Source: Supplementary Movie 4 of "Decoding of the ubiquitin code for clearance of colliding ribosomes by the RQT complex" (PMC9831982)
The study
The authors examine how the RQT complex, made of the RNA helicase Slh1, the ubiquitin-binding protein Cue3 and the zinc-finger protein Rqt4, deals with collided, ubiquitinated ribosomes in budding yeast. They combine biochemistry with high-speed atomic force microscopy (HS-AFM) of purified proteins.

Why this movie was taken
It shows Cue3 on its own, as a reference for assigning the parts seen when the proteins are imaged together as complexes. There are no cells and no fluorescence: protein in buffer lies on a mica surface and is scanned at room temperature by a fine tip. Colour reports height, with brighter presumably higher (no colour bar is visible in the frames supplied). Single panel. The movie opens with a title card reading 'Cue3, Frame rate: 10 fps' (0.1 s per frame); a clock is printed at top left and reads 13.3 s in the last frame. Scale is not given. The paper does not say what each bright spot in the field is.

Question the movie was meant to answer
What do the shape, height and motion of Cue3 look like when it is imaged alone?

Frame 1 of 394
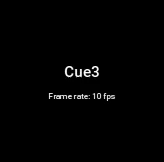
Cue3 is the ubiquitin-binding subunit of the RQT complex, which rescues colliding ribosomes in budding yeast. From other work, when a ribosome stalls and the one behind runs into it, the ubiquitin ligase Hel2 builds K63-linked ubiquitin chains on the small-subunit protein uS10. Cue3, through its CUE domain, and Rqt4 help bring RQT to that mark, and the helicase Slh1 uses ATP to split the leading ribosome into subunits, so the stuck nascent chain can go on to quality control.

Here Cue3 is isolated from all its partners: there is no Slh1, ribosome or ubiquitin, so any motion will reflect the protein's own flexibility, its diffusion on mica and some push from the tip, rather than rescue activity. Cue3 is expected to combine folded domains with flexible segments. Folded parts should stand up as compact, taller bodies, while disordered stretches would lie low and shift quickly, perhaps faster than the 0.1 s frames can follow. Its shape and height alone should help show which part of a larger complex is Cue3.

For now only the title card naming Cue3 and the frame rate is shown, so the protein's conformation and oligomeric state remain unknown.

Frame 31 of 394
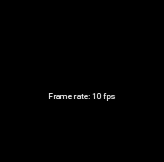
Cue3 has not yet come into view: the movie is still on its title card, with the protein's name now gone and only the frame rate left. Nothing has been learned about the molecule's shape, height or motion, and the blank field should not be read as bare mica or as protein that has left the surface.

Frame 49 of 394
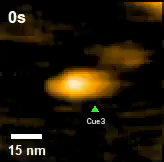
Cue3 now lies on the mica as one tall, compact body, and the authors' label points to it. Its visible outline is about 36 nm long and 16 nm wide by the scale bar, or about 23 by 12 nm at half its displayed height. The highest point sits off-centre, with a lower shoulder tapering away on one side, so mass is unevenly distributed: probably a folded core with a thinner or more mobile part beside it.

A single folded protein of Cue3's size (roughly 70 kDa) should be only about 6 nm across. Tip broadening accounts for some of the excess, but extended segments, movement during the scan or more than one copy could also contribute.

A lower, fainter body up to about 25 nm long lies beside it, nearly touching, with its centre about 28 nm from the core's peak. It could be a flexible region of the same Cue3, tethered by a linker too thin to resolve, or a separate molecule. Beyond it, the edge of another, taller body is already cut off by the corner of the field, so the labelled Cue3 is not alone on the mica and the faint body could belong to either. If tethered to the core, it should stay within a fixed reach of it; at the clock's zero, no motion can yet be judged.

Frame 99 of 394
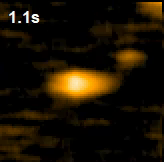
Cue3 now looks more like a folded core beside a smaller, mobile part that may sit on a flexible linker. Over 1.1 s the tall core keeps its peak within about 1 to 2 nm, probably because it sticks firmly to the mica, while the lower body shifts and changes shape. That body's centre comes in from about 28 nm to 22 nm from the core's peak by 0.8 s, when the two touch, then swings out to about 33 nm at 1.0 s and sits near 29 nm now. It tightens from about 25 nm to about 14 nm long. A low bridge joins the two at 0.1 s and again from 0.7 to 0.9 s; at 0.4 s it cannot be resolved, and now only a faint stub leaves the core's tapered end.

A limited reach with an intermittently visible bridge fits a disordered linker moving by thermal motion, perhaps with some push from the tip. The small body could be the CUE domain or the predicted four-helix bundle nearer the C-terminus, both too flexible to be seen in ribosome-bound RQT (PMC9938168), but nothing here identifies it. Low material also trails from its far side toward the tall body at the field's corner at 0.1 and 0.3 s, so it could instead belong to that neighbour.

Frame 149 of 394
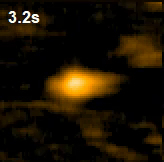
Cue3's tall core stays anchored while the smaller body beside it ranges farther and keeps changing form. Its centre moves out to roughly 38 to 40 nm from the core's peak by 1.7 to 1.9 s, then wanders at about 30 to 37 nm. It is tall and compact at 1.8 s and again at 2.0, 2.2, 2.6 and 2.7 s, but broad and low at 2.1, 2.8 to 3.0 and 3.2 s, as expected if a small part loosely held on mica alternates between brief rests and movement during the scan. Its outer side reaches the field edge at times, so the largest distances are approximate.

A low strand links it to the core at 2.5 s but is not resolved at 3.2 s. A flexible tether remains plausible, but faint material also extends away from the core, toward the neighbouring body at the field's corner, which has itself faded from view since about 1.7 s. That neighbour is therefore a serious rival as the small body's owner. Low patches also come and go on the core's opposite flank. They may be another mobile segment, but they barely exceed the background.

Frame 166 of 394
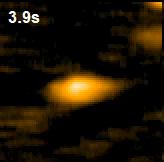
Cue3's tall core keeps its elongated, tapered form while the smaller body goes on ranging around it, so the difference in mobility has lasted nearly 4 s. The smaller body draws into a compact shape about 31 nm from the core's peak at 3.4 s, then moves out again to about 39 nm by 3.5 s and at least 42 nm by 3.7 to 3.9 s, where the field edge cuts it off. This back-and-forth is what thermal motion on a loose tether would give, and its return toward the core argues mildly against simple escape.

The link itself remains weakly supported: a faint wisp leaves the tapered end at 3.5 s, but no continuous strand reaches the smaller body. A separate, weakly adsorbed molecule is still possible, and the body at the field's corner is back in view by 3.9 s.

At 3.6 s the core and smaller body both step several nanometres in the same direction, which could be stage drift rather than a conformational change. Low patches beside the core keep changing but resemble the background, so they do not establish a second mobile segment.

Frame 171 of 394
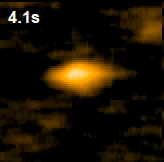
Cue3's core shifts about 6 nm along the mica, across its own long axis, between 4.0 and 4.1 s, having held its place from 3.9 to 4.0 s. Its orientation and tapered end are kept, so this looks more like a brief slip or a stage jump than unfolding. The core is slimmer at 4.0 s and bulges on one flank at 4.1 s, which could be a soft segment folding back against it, or movement during the scan.

The smaller body does not follow. It lies about 47 nm from the core's peak at 4.0 s, then spreads out low at about 42 nm, both cut by the field edge, so a uniform drift cannot explain both motions, although a jump partway through a scan could move one and not the other. The body at the field's corner disappears in the same interval, so the two may have been confused, and no strand joins the smaller body to the core.

Low arms reach from both sides of the core at 4.0 s and have mostly broken up by 4.1 s. They may be disordered chain, but remain close to background height.

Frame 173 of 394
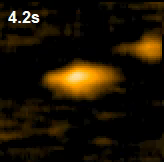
Cue3's smaller body pulls itself together and moves about 9 nm, while the tall core shifts by only about 1 nm, so this step is the small part's own motion rather than stage drift. Between 4.1 and 4.2 s it changes from a broad, low patch to a taller, compact body about 37 to 38 nm from the core's peak, still clipped by the field edge. A folded domain settling briefly on mica would look like this, having been smeared while it moved during the previous scan.

The compact body now carries a low tail about 9 nm long on its core-facing side. The core's own thin extension retracts by roughly 3 to 4 nm over the same step, leaving a blunter end. Both could be stretches of disordered chain, but a gap of several nanometres remains, and the tail follows the scan lines, so movement under the tip could also draw it out. A tether is suggested, not shown.

The core's flank bulge persists and broadens slightly, which makes a one-scan distortion less likely.

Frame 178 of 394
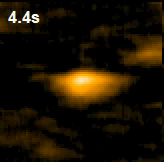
Cue3's smaller body does not stay settled: it is still compact at 4.3 s, then becomes lower and broader by 4.4 s, so its rest on the mica lasted only about two scans. Its visible part lies roughly 36 nm from the core's peak, although the field edge still cuts it off. From 4.2 to 4.3 s it and the core both move about 2 nm in the same direction, which is probably drift. The later loss of height is its own change, fitting a loosely held part that starts moving again or changes orientation.

The core keeps its tall peak while its outline changes from a smooth oval to a wedge with thin, drawn-out ends. Flexible segments spreading from a stable fold could do this, but the straight edge and both extensions follow the scan lines, so movement during the scan may contribute. The flank bulge also smooths out and then returns as a point, making it weaker evidence for a lasting rearrangement than I suggested. No strand bridges the gap.

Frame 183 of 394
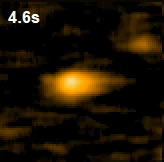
Cue3's two parts keep moving independently, and the smaller one has another brief rest on the mica. By 4.5 s it is taller and more rounded, with a low tail on its core-facing side; by 4.6 s it has shrunk to a small peak with a faint skirt, as expected if a folded part settles for about one scan and then shifts again. The core's peak moves about 6 nm away from it between 4.4 and 4.5 s while the small body moves only about 2 nm, so this is not simply shared drift. Their separation grows from roughly 36 to 41 nm, within the earlier range, and is about 39 nm by 4.6 s.

The core's peak then nearly holds, but its ends change: the end nearer the small body shortens and rounds off, then draws out into a thin tail, while the opposite end becomes blunt. Flexible segments around a stable fold would probably do this, though the tail follows the scan lines. The small body's tail is lost by 4.6 s and no strand crosses the gap, so a separate neighbouring molecule remains possible.

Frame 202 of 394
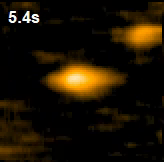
Cue3's smaller body makes a complete excursion toward the core and back while the core stays put, the clearest sign yet of bounded motion. Its separation is near 38 to 41 nm until 4.8 s, drops through about 35 nm to 30 nm by 5.0 s, stays there at 5.1 s and returns to roughly 37 to 40 nm by 5.3 to 5.4 s, where the field edge again cuts it off. The core's peak moves less than about 2 nm, so drift cannot explain this. The small body stands tall both near (5.1 s) and far (5.4 s), but is lower and spread out at 4.8, 5.0 and 5.2 s, probably a folded part alternating between brief rests and movement.

At 5.0 and 5.2 s it trails low material toward the core, possibly disordered chain, but a gap remains, so a separate molecule is still possible. A low flap on the core's flank facing the smaller body recurs from 4.8 to 5.2 s; its repeated position makes a flexible segment there more plausible than I allowed.

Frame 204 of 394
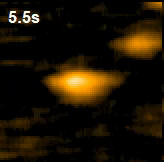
Cue3's smaller body moves about 5 nm back toward the core between 5.4 and 5.5 s, while the core's peak shifts only about 1 nm. Their separation falls from roughly 40 to 36 nm, another small inward step within the established range. The small body is slightly lower but still compact, and a faint skirt now spreads on its far side, probably because it is loosely held and changing orientation on the mica. Its low core-facing tail persists with a more tapered outline, but no strand crosses the gap.

The core keeps its tall peak and length, yet its outline becomes wedge-like again: the flank facing the small body flattens and the opposite flank fills out by about 1 to 2 nm. Low material remains on the flattened flank, modestly supporting a flexible segment there.

A raised body shows again at the field's corner beyond the small one, cut off by the edge, where one was visible at the start and at 3.9 s. It is probably the same neighbour returning to view, so another molecule lies within reach and the small body's identity stays open.

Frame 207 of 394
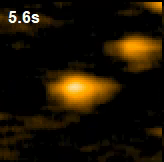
Cue3's smaller body appears to swing its loose part around: the low skirt on its far side is gone by 5.6 s, and a low lobe about 5 nm deep now hangs on the flank nearest the core. The body itself stays tall and compact, so a folded part is probably resting on the mica while a softer segment, or its own orientation, changes.

Both parts move about 3 nm, partly in the same direction, so some of this may be drift. Their separation barely changes, from roughly 36 to 35 nm.

The core keeps its peak height but shortens by about 3 nm as both thin ends draw in, and its flattened flank fills out again. The flattening therefore lasted about one scan and was not a stable rearrangement. The low flap there shrinks to a faint fringe, as a mobile segment might.

No strand crosses the gap, and the corner body persists, so a neighbouring molecule remains possible.

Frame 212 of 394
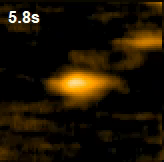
Cue3's core and smaller body are now almost joined by low material, the best sign of a tether since the strand at 2.5 s. At 5.7 s the smaller body loses most of its height and spreads into a broad patch about 34 nm from the core's peak, while a low lobe pushes out about 7 nm from the core's facing flank. By 5.8 s the smaller body has partly regained height about 40 nm away, and the lobe has become an irregular, looped band reaching most of the way to it. Disordered chain changing shape between folded parts would probably look like this, and the core's peak moves only about 1 to 2 nm.

The lobe appears where the earlier flap did, which strengthens the case for a flexible segment there. The core's tapered end also draws out a short tail that bends across the scan lines, so scan streaking alone explains it poorly.

The band is no taller than scattered background patches, and the corner body is at its tallest yet at 5.7 s, so a neighbouring molecule remains possible.

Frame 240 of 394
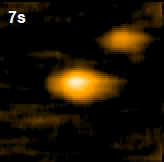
Cue3's smaller body is briefly joined to the core, then moves in and settles unusually well. At 5.9 s, still about 40 nm away at the field edge, it is met by a low strand that slants from the core's facing flank along almost the whole gap; by 6.0 s the strand has gone. Its separation then falls from about 38 nm to 31 nm by 6.2 s, with the body low and drawn out at 6.1, 6.2 and 6.4 s. It regains height by 6.6 s and stays about 31 nm away at 6.7 and 7.0 s. It probably finds a firmer contact with the mica after rearranging, so its rests are not limited to the one or two scans I suggested. Now clear of the field edge, its body measures roughly 25 by 12 nm.

The core's peak stays within about 2 nm, so drift cannot explain the approach. Another low strand nearly bridges the parts at 6.6 s before a gap returns. A low lobe repeatedly changes shape on the core's facing flank, strengthening the case for mobile chain there. The corner body stays behind as the smaller one approaches, so the two are not obviously coupled, though at 6.1 s the small body is smeared out toward it and a separate neighbour remains possible.

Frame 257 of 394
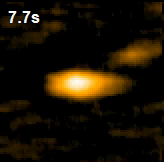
Cue3's smaller body ends its long rest and swings partway around the core instead of escaping. It stays tall, about 31 to 34 nm from the core's peak, until 7.3 s and then loses height at 7.4 s. At 7.5 s it flattens into a low, slanted strip, at 7.6 s it is back about 29 nm away, and by 7.7 s it has partly regained height some 9 nm from where it rested, beside the core's tapered end. The separation is then about 30 nm and the core's peak moves only 1 to 2 nm, so this is mostly a sideways move at nearly constant reach, which a tether would allow.

Low material lies in the gap at 7.3, 7.4 and 7.5 s. At 7.4 s it partly fills the space between the small body and the core's flank lobe, perhaps as mobile chain. It remains as faint as the background, so it adds little by itself and a neighbour is still possible.

The core's facing lobe has gone by 7.7 s, while the core is slightly longer and slimmer, perhaps because soft segments have shifted toward its tapered end.

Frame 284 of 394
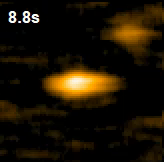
Cue3's smaller body shows its best tethered behaviour so far: it swings around the core at an almost fixed reach, and for one scan the two are joined. After moving out from 30 to about 36 nm, it stays roughly 34 to 38 nm from the core's peak while its direction rotates by about 20 degrees, reversing the earlier swing toward the tapered end. The core's peak barely moves.

At 8.2 s, near the farthest reach, a low strand runs from the core's facing shoulder to the smaller body. It slants across the scan lines, so it is probably extended disordered chain. A remnant lies in the gap at 8.4 s and is then lost, so a link is likely but not proven.

The smaller body stands tall at 8.2 and 8.6 s but spreads low at 8.4 and 8.7 s, probably as it rearranges between brief contacts. By 8.8 s its skirt reaches toward the field's corner, where the neighbour has been seen, so a neighbour remains possible. Low material recurs on the core's opposite flank, but is no taller than background.

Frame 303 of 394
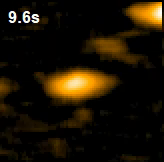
Cue3's smaller body makes another excursion out and back. Its distance from the core's peak grows from about 34 to 41 nm by 9.0 s, lies between 34 and 39 nm until 9.3 s, then drops to about 29 nm at 9.5 s and 24 nm at 9.6 s, while the core's peak barely moves. At 9.2 and 9.3 s broken low material lies between it and the core's facing shoulder, as slack disordered chain might, but it is no taller than the background and does not form a continuous strand.

A body about as tall as the core enters at the corner between 9.3 and 9.5 s, so a neighbouring molecule is almost certainly within reach. At 9.4 s, as it arrives, the smaller body is reduced to low fragments, and it reappears lower and closer to the core, so the newcomer might have nudged it. At 9.6 s a low strand points from the smaller body toward the newcomer, so that body could still belong to the neighbour.

Another raised body, cut off by the field edge, shows beyond the core's blunt end at 9.0 s, about 37 nm from its peak. It stands as tall as the smaller body and is low or gone within a few scans, so loosely held material moves on that side too.

A low knob recurs about 14 to 17 nm off the core's opposite flank at 9.2, 9.5 and 9.6 s, making a second mobile segment somewhat more plausible.

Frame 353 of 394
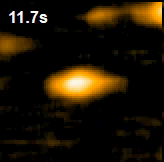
Cue3's smaller body comes closer to the core than at any time since they touched at 0.8 s, then swings out to the neighbouring molecule, while the core stays anchored. Its distance from the core's peak falls to about 18 to 23 nm between 9.7 and 10.3 s and rises to 28 to 30 nm, where at 10.7 s its edge meets the tall corner body. At 10.9 and 11.0 s only low fragments remain, probably because it moved during the scan. It regains height at 11.1 s, 25 nm away, with low material joining it to the core; a fainter slanted strand at 11.3 s stops short. These again suit disordered chain between folded parts.

By 11.6 to 11.7 s, however, it is 34 nm out and a raised bridge joins it to the corner body, taller than most of the strands seen toward the core. This could be transient contact, or it could belong there: since the neighbour arrived, the small body has stayed within about 24 to 41 nm of the visible part of it whenever resolved, much the same reach as from the core. Its ownership is still unsettled.

The body beyond the core's blunt end is back from 10.6 s and about as tall as the smaller body at times, about 35 to 39 nm away. It could be another mobile domain or a neighbour's, but the field edge limits its apparent position. The opposite-flank knob does not persist, weakening the second segment I suggested there.

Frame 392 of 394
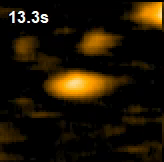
Cue3's smaller body shuttles between the neighbouring molecule and the anchored core, so the bridge at 11.7 s was one of at least two contacts. The link to the corner body holds through 11.9 s and is gone at 12.0 and 12.1 s, when the smaller body comes in to about 24 to 29 nm from the core's peak. It moves out to 33 nm and rejoins the neighbour at 12.2 s, with the tallest bridge yet, is strung out low toward it at 12.3 and 12.4 s, and is clear of it by 12.5 s. It then stays 25 to 31 nm from the core's peak and ends at about 24 nm, while the core and corner body barely move. Repeated contact and release fits a mobile domain visiting a neighbour, but a domain tethered to the neighbour would also range like this, and no strand reaches the core in this interval.

The body beyond the core's blunt end stays about 36 to 42 nm away, cut off by the field edge, until the last scan, when it stands fully in view at about 30 nm as a low, compact form about 10 nm across. Low material lies between it and the core, perhaps chain, so it may be a second mobile domain or belong to another copy.

The core keeps its elongated, tapered form. Its displayed peak is lower from 12.3 s, apart from one scan at 13.1 s, which looks more like a shifting height baseline than settling. Cue3 imaged alone thus looks like a stable core with at least one mobile part that is possibly its own; which domains these are remains unknown.

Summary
Cue3 helps RQT recognise ubiquitin on collided ribosomes (known from other work). Here, without partners, Cue3 shows only its own flexibility, surface adhesion and possible tip effects. After the title card, it appears at 0 s as a tall, elongated core with an off-centre peak and one tapered end. That core stays anchored to 13.3 s, apart from small shifts such as the step of about 6 nm at 4.0–4.1 s.

A lower, smaller body wanders beside it in nearly every scan, roughly 18–47 nm from the core's peak (median about 32 nm; the largest values are cut by the field edge). It repeatedly stands tall, then spreads low, probably alternating between rest on the mica and movement. It touches the core at 0.8 s, moves inward at 5.0 s, settles at about 6.6–7.3 s, swings sideways at 7.7 s and comes closest, about 18 nm, at 9.8–10.3 s. Faint strands toward the core at 2.5, 5.9, 8.2 and 11.1 s suggest a disordered tether, but they are rare and little taller than the background. A tall neighbour, whose edge shows at the field's corner from the start, stands well in view from 9.4 s. The smaller body meets it at 10.7 s, bridges to it at 11.6–11.9 s and again at 12.2–12.4 s, and ends about 24 nm from the core.

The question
The movie answers partly. Shape and motion are clear for the core: an elongated, tapered body about 36 by 16 nm in outline (21 by 11 nm at half height), nearly stationary while its thin ends and flanks change (frames 49, 166, 202, 240, 392). Height is answered only in relative terms, because no height scale is visible and the displayed level drifts slowly: the core and the neighbour are tallest, the smaller body intermediate, and the strands near background.

A mobile smaller body accompanies the core and may be on a flexible linker. Frames 284, 303 and 392 summarise its swing, approach and return, but frame 353 shows it bridged to a neighbour. Once the neighbour is well in view, the smaller body usually keeps about the same distance from it (roughly 21–41 nm) as from the core, so its ownership is unproven. The field is also too small to show whether it could wander farther. The movie does not identify domains or establish copy number.

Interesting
First, the smaller body's lasting presence and returns could mean that Cue3 carries a folded domain on a long disordered linker, perhaps helping it search for ubiquitin. Cue3 is predicted to have an N-terminal helical domain (residues 1–297), a CUE domain (298–360) and a four-helix bundle (468–541), the last two too mobile to see on the ribosome (PMC9938168). Two globules joined by a disordered linker are common in HS-AFM, and a fully disordered stretch of the roughly 107 residues before the bundle would average about 13 nm on mica by a published scaling law (PMC9776203). The gap between the outlines here is typically about 15 nm, so the reach is plausible if the chain leaves the core's edge, and suits the bundle at least as well as the CUE domain. Against this, disordered chain is usually visible in such work but mostly missing here. I have low to moderate confidence in the tether, and less in the function or domain. Shortening the linker, or deleting or tagging either domain, should change the reach or mark the body.

Second, the core is far larger than the roughly 6 nm expected for a single compact 70 kDa fold, and its outline matches or exceeds that of Slh1 alone in the same paper's movie (about 30 by 13 nm against 25 by 12 nm at 30% of displayed height), although Slh1 has about three times the mass. It could be an oligomer or an extended monomer, but different tips and height scales limit the comparison. My confidence is low. Mass photometry and calibrated AFM volumes would decide.

Third, the smaller body contacts a tall neighbour repeatedly between 10.7 and 12.4 s, while another compact body comes and goes beyond the core's blunt end from 9.0 s and stands about 30 nm away at 13.3 s. These could reflect weak Cue3–Cue3 contacts, a second mobile domain, or domains owned by the neighbours. My confidence is low. Imaging at lower concentration and in a wider field would test all three.

